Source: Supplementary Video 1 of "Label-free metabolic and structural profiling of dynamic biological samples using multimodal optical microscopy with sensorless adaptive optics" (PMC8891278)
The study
The authors build a label-free microscope that records NAD(P)H autofluorescence lifetime (FLIM), second harmonic generation and optical coherence microscopy (OCM, scattering) together, and test it on cultured cells, excised tissues and living mouse skin.

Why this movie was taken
To try the microscope on a changing sample. Trypsinised, resuspended MDA-MB-231 human cancer cells, unlabelled, are added in medium to an empty poly-D-lysine-coated glass-bottom dish during acquisition, at room temperature. The focal plane is 2 µm above the glass. Left: NAD(P)H lifetime (orange short, blue long, about 800-3200 ps; brightness follows fluorescence intensity); protein-bound NAD(P)H has a longer lifetime than free. Middle: en face OCM intensity (dark blue low, yellow high). Narrow third panel: OCM intensity, probably a depth section (not labelled). Right: running plots of frame-mean fluorescence (MPM, dark blue) and OCM (orange) intensity, and of mean lifetime. One frame per 2.5 s, clock 0 to 62.5 s. Scale bar 50 µm.

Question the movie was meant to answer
How do the structural (OCM) and metabolic (NAD(P)H intensity and lifetime) signals at this plane behave over time after cells are added to the dish?

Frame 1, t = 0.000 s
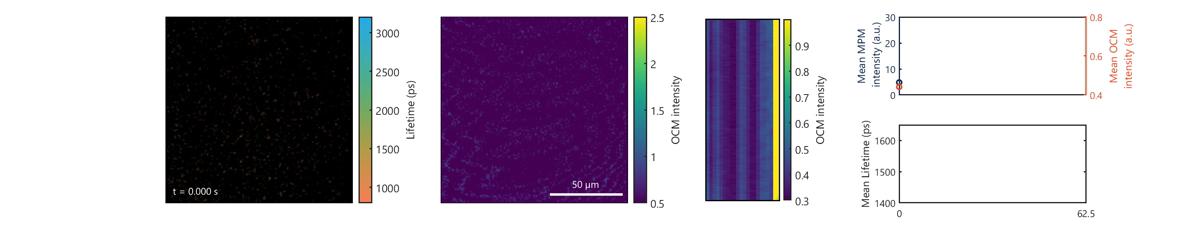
The system is a suspension of MDA-MB-231 cells, a human breast cancer line, about to meet an adhesive surface. Trypsin has cut the proteins that held these cells down, so they should arrive rounded. Their own NAD(P)H supplies the fluorescence: this electron carrier serves glycolysis in the cytosol and respiration in mitochondria, while NADPH supports biosynthesis and antioxidant defence. Free NAD(P)H has a distinctly shorter lifetime than enzyme-bound NAD(P)H [PMC5883019], so the mean lifetime reports the balance between them, though not a single pathway. Scattering in OCM comes from refractive-index differences at membranes and organelles. A cell this size, slightly denser than medium, should sink at several micrometres per second by Stokes' law, and poly-D-lysine's positive charges should attract its negatively charged surface before integrin adhesions mature. With focus 2 µm above the glass, the experiment probes when cells reach this plane and how their signals then behave.

No cell is there yet. The fluorescence is only dim, mostly short-lifetime specks with no cell-sized outline, probably stray photons and detector noise. Scattering is low and its faint texture suggests the coated glass; the depth panel's continuous bright edge is probably that interface. Mean fluorescence (about 5) and OCM (about 0.43) therefore set the cell-free baseline, and no mean lifetime is plotted.

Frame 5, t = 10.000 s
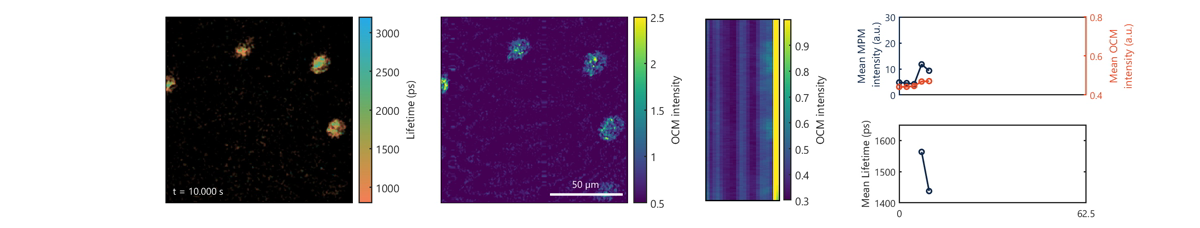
The first cells reach the focal plane between 5 and 7.5 s, and they arrive still moving, not yet held by the coating. At 7.5 s one cell is a compact disc, while two others are drawn out into streaks, alike in NAD(P)H and scattering, most likely because they were carried along during the scan rather than extending protrusions. By 10 s four rounded cells show NAD(P)H, one cut by the left edge, as expected after trypsin; whether any are the same cells is uncertain. A fifth, at the bottom edge, scatters faintly but has no NAD(P)H yet, as if OCM catches a cell still sinking toward the thinner fluorescence slice. Scattering beside the depth panel's bright edge supports reading that edge as the glass.

Mean NAD(P)H rises from about 4 to 12, then slips to 9 as the large disc gives way to smaller, dimmer sections, while OCM climbs slightly to 0.47. Mean lifetime falls from about 1565 to 1440 ps, but different cells and slices are being sampled, so this is probably not a metabolic switch. Dim cell margins read short and bright interiors longer; the empty background also reads short, so too few photons could produce such a rim.

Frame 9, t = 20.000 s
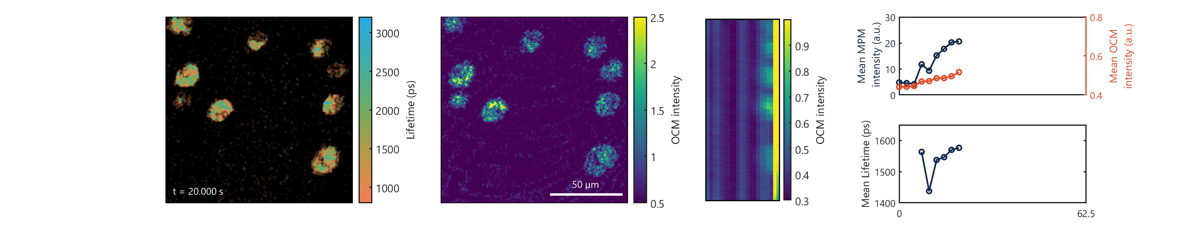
Cells keep settling onto the coating, and sinking through the focal plane explains most of the signal growth. The clearest case, left of centre, enters at 15 s as a small, dim, short-lifetime patch and is a broad disc by 17.5 s, its NAD(P)H area more than doubling, as expected when the plane cuts first the lower cap of a sphere, then its wider body. The cell that only scattered at the bottom edge gains NAD(P)H by 12.5 s. Nine cells are present by 20 s. The newest two already scatter clearly while their NAD(P)H is faint, again as if OCM samples a thicker slice. Cells already in the plane still drift the same way, mostly at 1-2 µm/s, so they are not yet firmly held.

Mean NAD(P)H rises from 9 to 21, flattening at the end, and OCM reaches about 0.52. Lifetime recovers from 1440 to 1580 ps, mostly in the first 2.5 s, as bright interiors come to outweigh dim margins; this supports sampling over a metabolic switch. Whether those interiors hold more mitochondrial, enzyme-bound NAD(P)H cannot be told here. The lower right cell keeps a dim gap between longer-lifetime regions, possibly its NAD(P)H-poor nucleus.

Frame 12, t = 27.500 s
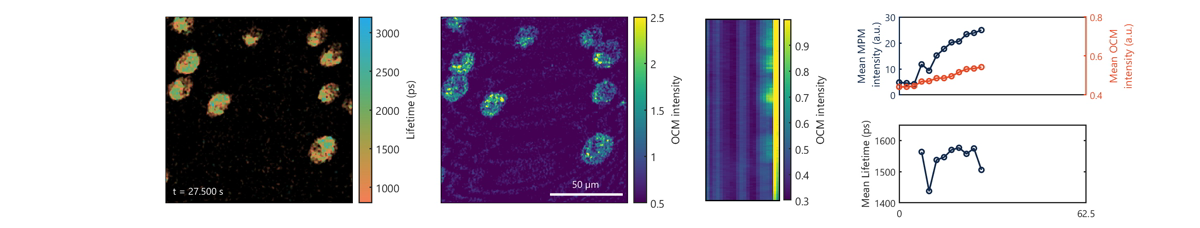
Settling is slowing: the plane still holds the same nine cells plus edge slivers, so most of the new signal comes from cells already there filling it. The two latest arrivals gain clear NAD(P)H within 2.5 s, as expected when wider cytoplasm sinks into focus. Mean NAD(P)H rises from 21 to 23.5 in that step, then only to 25, while OCM goes from 0.52 to 0.54.

The cells drift the same way, so residual flow in the medium probably carries them, and their typical speed eases to about 0.9 µm/s. The central cell slows to about 0.4 µm/s, while the small cell above the large lower right one still moves at about 1.2 µm/s. Slowing could mean that the flow is dying down, early contact with poly-D-lysine, or both; the unevenness hints at contact.

The lower right cell's dim gap travels with it, so it is a structure of that cell, with the nucleus still the likeliest candidate. Mean lifetime wavers near 1560-1575 ps, then falls to 1505 ps without a major new arrival. Changing cell slices or noise could explain this single point; it does not establish a shift toward free NAD(P)H.

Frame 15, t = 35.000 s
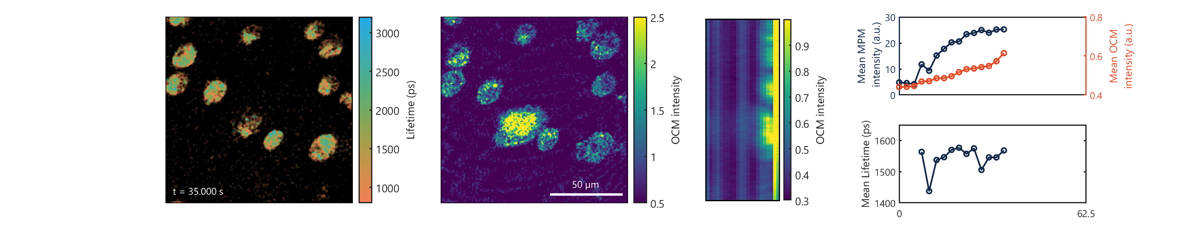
Structure and metabolism now separate: a large, strongly scattering body sinks beside a small new cell and lifts OCM without lifting mean NAD(P)H. The small cell enters at 30 s and fills with NAD(P)H within 2.5 s, as earlier arrivals did. At that moment the depth panel already shows a haze farther from the glass, where no earlier cell scattered, so something tall is coming down. The larger body enters the plane at 32.5 s, about 30 µm long, and by 35 s spans roughly 40 by 29 µm, about three times its neighbours' area. Its core then scatters intensely while its NAD(P)H stays dim and patchy. It may be a clump or giant cell, mostly above the thinner fluorescence slice, or a damaged, NAD(P)H-poor cell.

OCM climbs from 0.54 to 0.61 while NAD(P)H holds near 25. Mean lifetime recovers to about 1570 ps, so the 1505 ps dip was transient.

The newcomers drift at about 2 µm/s while most residents move at 0.5-0.8 µm/s, perhaps because flow is faster farther from the glass. The lower right cell barely moves, probably held by the coating, but the central cell, which had slowed, travels about 8 µm and is not anchored.

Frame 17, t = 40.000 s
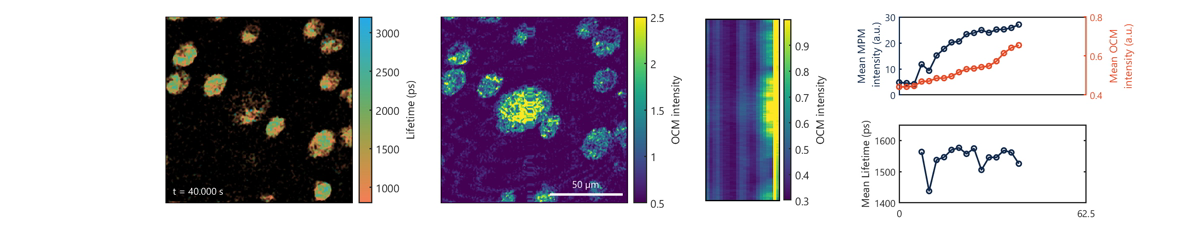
The large body keeps scattering strongly without filling with NAD(P)H, which neighbouring cells did within about 2.5 s. By 40 s its scattering spans about 43 by 33 µm and spreads outward, while its NAD(P)H, averaged over that area, stays at less than a third of its neighbours' and lies mostly in its trailing half. The haze in the depth panel moves with it, so it reaches farther from the glass than any other cell, which suits a clump or giant cell. Trypsin injury with leakage of soluble NAD(P)H is also possible; nothing here tests it. Its short lifetime is what equally dim parts of other cells show, so it does not mark a distinct metabolic state. Striping at 40 s is a scan artefact, not organelles.

Other cells keep settling. One near the lower edge appears at 37.5 s as a small, largely short-lifetime patch and gains a longer-lifetime interior by 40 s. Two more enter at the bottom edge as scattering with almost no NAD(P)H.

OCM rises from 0.61 to 0.655 and NAD(P)H from 25 to 27. Lifetime slips to about 1525 ps, still within earlier wavering. The large body and its small companion drift at nearly 2 µm/s, whereas the upper left pair barely moves, suggesting uneven capture by the coating.

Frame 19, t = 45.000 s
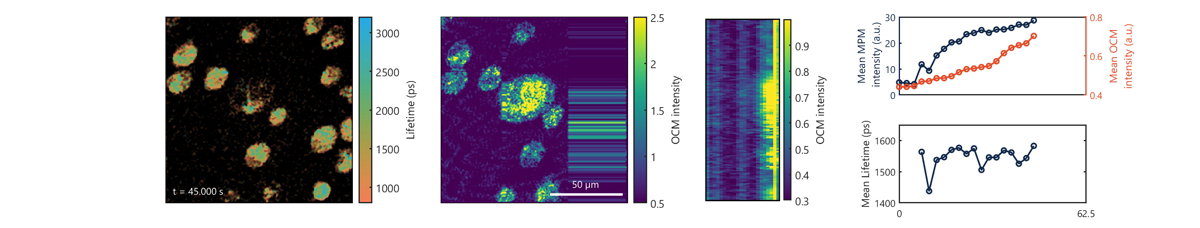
Cells are still settling, and two newcomers repeat the usual filling pattern, which makes the large body's failure to do so more telling. A cell below that body enters at 42.5 s, still faint in NAD(P)H and scattering, and becomes a broader disc with a longer-lifetime interior by 45 s; a neighbour at the right edge fills similarly. The large body stays dim and patchy in NAD(P)H 12.5 s after entry, and its strongest scattering shifts away from its remaining NAD(P)H. Such mixed contents suit a clump or one unevenly cut large cell as well as damage. Two ordinary-sized cells at the bottom edge also scatter strongly with little NAD(P)H, so great size is not required for the mismatch. The lower right cell's dim gap has largely closed, so that structure has turned or moved out of the plane.

Mean NAD(P)H holds at 27, then reaches nearly 29 as the newcomers fill. Lifetime climbs from 1525 to about 1585 ps, slightly above earlier peaks, probably as bright interiors weigh more rather than a shared metabolic shift. OCM's final jump, 0.665 to 0.70, coincides with smeared scan data, so it cannot be read as added cell material.

The large body and companion slow together to about 1.4 µm/s, keeping nearly the same spacing, so they are probably stuck together; the upper left pair stays put.

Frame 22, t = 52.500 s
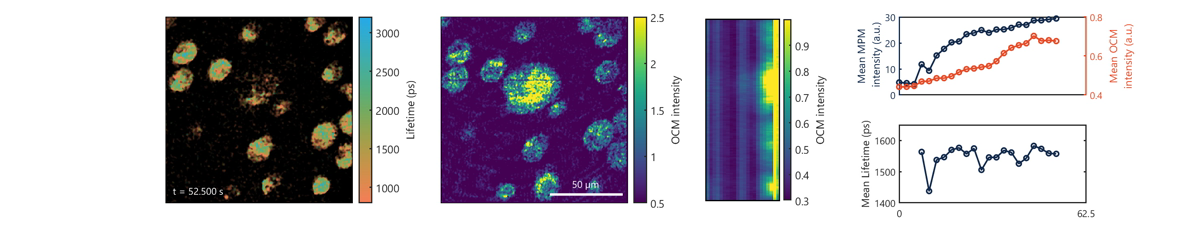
The population approaches a plateau: most cells in the plane are already well filled, and small gains are offset by cells that fade. Mean NAD(P)H only creeps from 29 to 29.5. OCM settles near 0.68 once the smearing clears, so the earlier 0.70 was indeed inflated.

The small cell beside the large body reverses the usual filling pattern. Over 7.5 s its NAD(P)H area falls by almost half, to dim, short-lifetime patches, and its scattering area also contracts. It keeps its place beside the large body meanwhile, so it is probably being tilted or lifted partly out of the plane as the pair shifts; its neighbours' steady signal argues against bleaching. A cell to its right dips slightly in NAD(P)H with scattering unchanged, too small a change to call a loss. Mean lifetime eases to about 1558 ps, within earlier wavering.

The large body stays NAD(P)H-poor 20 s after entry and slows to about 1 µm/s. Most other cells have slowed too, to about 0.5 µm/s, so the flow itself is probably dying down. The two NAD(P)H-poor cells near the lower edge also remain unfilled 10 s or more after entry, unlike ordinary arrivals. A faint patch in both signals at 52.5 s, lower left, is probably another cell arriving.

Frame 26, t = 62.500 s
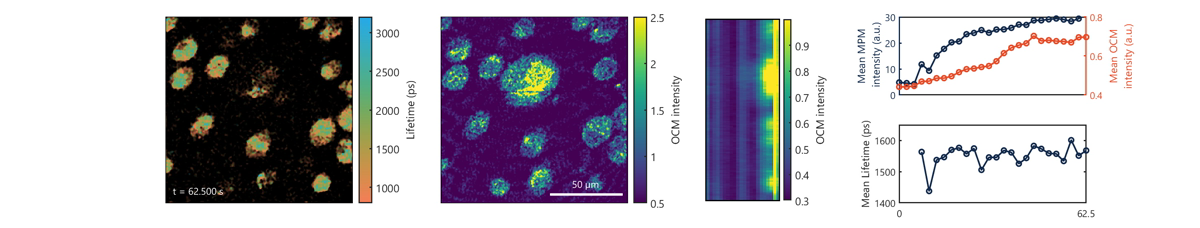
The field ends near saturation: a few cells still settle while the large body and its companion fade, so mean NAD(P)H stays near 29 to 29.5. The faint lower-left patch was indeed an arriving cell: it gains patchy NAD(P)H and scattering by 55 s, fills further by 57.5 s, and drifts at roughly 0.6 µm/s. Another cell reaches the left edge at 62.5 s. The large body's companion nearly vanishes in both signals, strengthening the reading that it left the plane.

The large body slows to about 0.6 µm/s and stays NAD(P)H-poor after 30 s, while the depth panel still shows its scattering reaching farther from the glass than any neighbour's. Two ordinary-sized lower cells likewise scatter strongly with patchy or almost no NAD(P)H, so the mismatch is not unique to it; damage is plausible in any of the three but untested, and a clump remains possible for the large one.

OCM rises from 0.67 to 0.70 at the end, spread over the field rather than from one arrival. Lifetime touches 1600 ps once, then returns to about 1570 ps. Over the minute, both intensities track cells settling into the plane, while lifetime shows no sustained metabolic shift. Typical drift is down to about 0.3 µm/s, and the cells remain compact, without visible spreading.

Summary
Trypsin-rounded MDA-MB-231 cells sink through medium toward poly-D-lysine, and their own NAD(P)H and light scattering report when they reach a plane 2 µm above the glass. The plane is cell-free at 0 s, and the first cells enter between 5 and 7.5 s. Nine are present by 20 s. Several first appear as small, dim patches and become discs within about 2.5 s, as expected when a sphere's lower cap and then its wider body enter focus; some scatter before their NAD(P)H appears. Mean NAD(P)H rises from about 5 to 21 by 20 s, 25 by 35 s and 29 by 45 s, then levels off as late arrivals are offset by cells that fade. A large, strongly scattering, NAD(P)H-poor body enters at 32.5 s and lifts OCM. Cells drift the same way, typically slowing from about 2 to 0.3 µm/s, probably because residual flow dies down; some stop earlier than others, suggesting uneven capture by the coating. No cell visibly spreads by 62.5 s.

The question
The movie answers this partly. Both intensities rise as cells fill the plane (0, 20 and 35 s). NAD(P)H rises early and plateaus from about 45 s; OCM climbs from 0.43 to about 0.70, rising more steeply after 32.5 s because of the large body. The 45 s OCM value is inflated by smeared scan data. Mean lifetime dips to about 1440 ps at 10 s, when few and dim cells are sampled, then mostly wavers between 1505 and 1600 ps without a sustained trend. The intensity behaviour is therefore clear, but metabolic stability per cell is not: frame means mix changing cells and slices, dim regions read short, and one minute cannot reveal slower adhesion responses.

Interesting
First, the large body scatters intensely yet stays NAD(P)H-poor for 30 s (35, 45 and 62.5 s). It covers three to four times its neighbours' area and reaches farther from the glass, which suits a clump or giant cell; a trypsin-damaged cell that leaked NAD(P)H is also possible. Two ordinary-sized cells near the lower edge show the same mismatch (45 and 62.5 s), so size alone does not explain it. The mismatch is clear, its cause open. A membrane-impermeant viability dye with fluorescence z-stacks would separate these.

Second, many cells seem to show longer-lifetime NAD(P)H inside a short-lifetime rim (20 and 62.5 s). Lifetime follows brightness, though: equally dim interior and rim regions read similarly, and the empty background reads shorter still. The rim therefore probably reflects few photons mixed with background rather than freer cytosolic NAD(P)H. Longer exposures with background subtraction, a mitochondrial dye and respiratory inhibitors would test whether any compartment difference remains.

Third, the large body's companion travels with it at nearly fixed spacing, fades in both signals after 45 s and nearly vanishes by 62.5 s, while upper-left cells stay put. The two are probably joined, and the companion may be tilted out of the plane as the pair settles; weak adhesion to the coating is another guess. Its departure from the plane is likely. Three-dimensional tracking on coated and uncoated glass under controlled flow would test this.

